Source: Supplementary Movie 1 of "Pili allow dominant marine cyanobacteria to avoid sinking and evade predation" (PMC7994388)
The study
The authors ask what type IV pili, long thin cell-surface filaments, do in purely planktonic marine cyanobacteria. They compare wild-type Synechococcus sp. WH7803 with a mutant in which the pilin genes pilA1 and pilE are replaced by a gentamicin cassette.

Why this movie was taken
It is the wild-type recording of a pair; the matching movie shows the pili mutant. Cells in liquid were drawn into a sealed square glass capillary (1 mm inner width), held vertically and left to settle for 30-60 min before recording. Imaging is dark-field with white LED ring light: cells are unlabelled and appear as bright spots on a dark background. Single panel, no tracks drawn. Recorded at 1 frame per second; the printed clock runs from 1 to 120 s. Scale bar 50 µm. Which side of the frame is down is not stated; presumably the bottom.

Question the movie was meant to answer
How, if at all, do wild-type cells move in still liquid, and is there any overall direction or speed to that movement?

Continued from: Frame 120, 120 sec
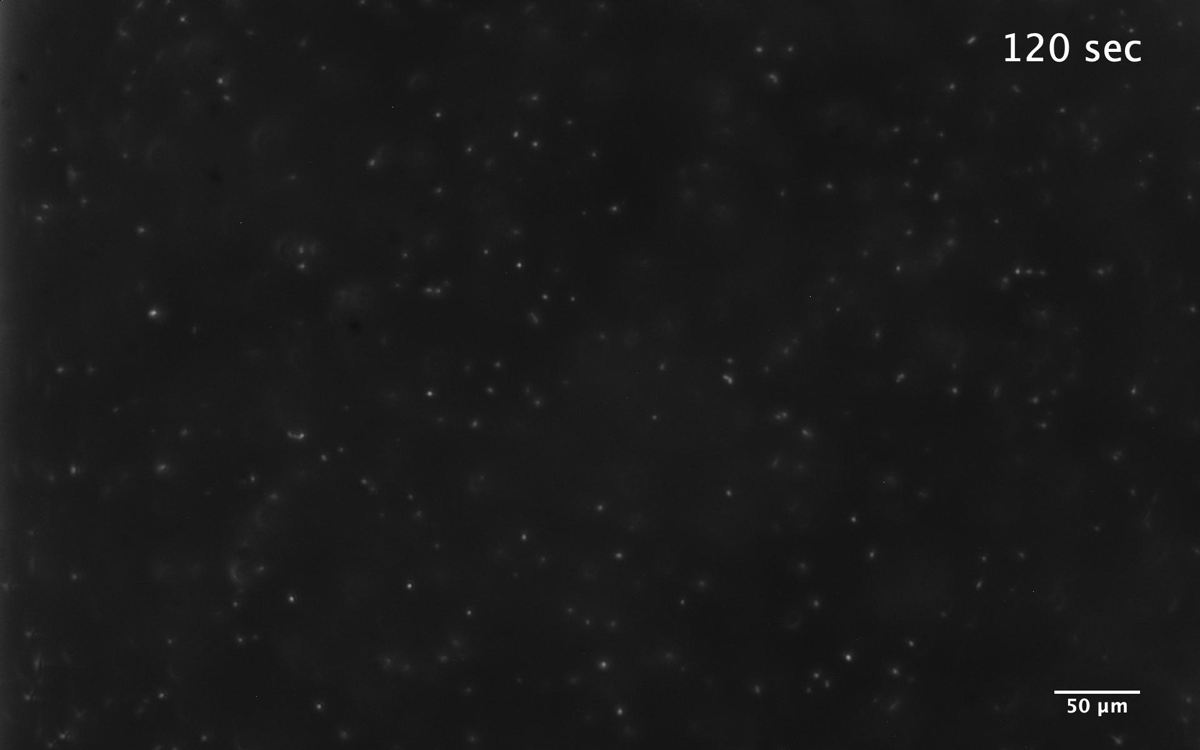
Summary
Synechococcus WH7803 stays suspended in still seawater, moved mainly by thermal collisions. From 1 to 120 s the wild-type cells wander in different directions and none swims. About 180 tracked cells spread roughly 3.9 µm root-mean-square in each 15 s. Their sideways diffusion, about 0.24 µm² per second, is near 60% of that expected for a bare 1 µm sphere; elongated or paired cells could explain this without pilus drag.

There is no population-wide sinking. The mean vertical movement lies between zero and about 0.03 µm per second upward, depending on how dim a cell is included. Individual cells do keep slow vertical speeds of their own, differing by about 0.07 µm per second: cells in the middle third rise about 6 µm over the movie, those in the right third descend about 3 µm. Some cells flare as they tumble end-on, being round when bright and elongated when dim. One short group turns, bends and stays together, probably as a joined chain. The pili themselves are too thin to see.

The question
Wild-type cells move diffusively, without swimming and without a strong overall direction. The movie answers this clearly for propulsion and for common sinking: any shared vertical speed is below about 0.05 µm per second, and it is not downward if the bottom of the image is down. A bare 1 µm cell might sink at only a few hundredths of a µm per second and weak convection could mask that, so this movie alone cannot show that pili prevent sinking. The matching mutant movie gives the contrast: its cells move together toward the bottom of the image at about 0.27 µm per second, roughly 33 µm in two minutes. Round-looking mutant cells do so too (about 0.25), although the mutant has more long bodies, and its slower movement near the wall suggests some liquid flow. The pair therefore supports a role of pili in keeping cells suspended, without showing how.

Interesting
1. Cells on the right descend while cells in the middle rise, and cells tend to keep the same vertical direction from the first to the second half of their tracks. Weak convection that varies with position and depth is likely; differences in cell density could add to it, because the persistence remains when the left, middle and right averages are removed. Confidence is high for the pattern, low for the cause. Record density-matched beads alongside the cells, then rotate the capillary.

2. Three cells right of centre remain within about 20 µm of one another throughout, and two touch at 120 s. This does not reveal slack pilus links: across the field, neighbours that start 4-12 µm apart separate as far as randomly matched cells would, and most such pairs are expected to remain within 20 µm. Confidence against tight or common links is moderate, since depth is not resolved. Track pairs in three dimensions and label the pili.

3. The hooked group left of centre is bent at 1 s, clumped at 16 s, straight at 61 s and curved at 120 s, yet remains a unit. Flexible attachment is likely; incomplete daughter separation or adhesion could cause it. Bodies longer than about 6 µm make up roughly 6% of sharp objects here but about a third in the mutant movie, so pili are not needed to hold such chains. Confidence is high for attachment, low for cause. Image membranes, septa and pili at high resolution in both strains.

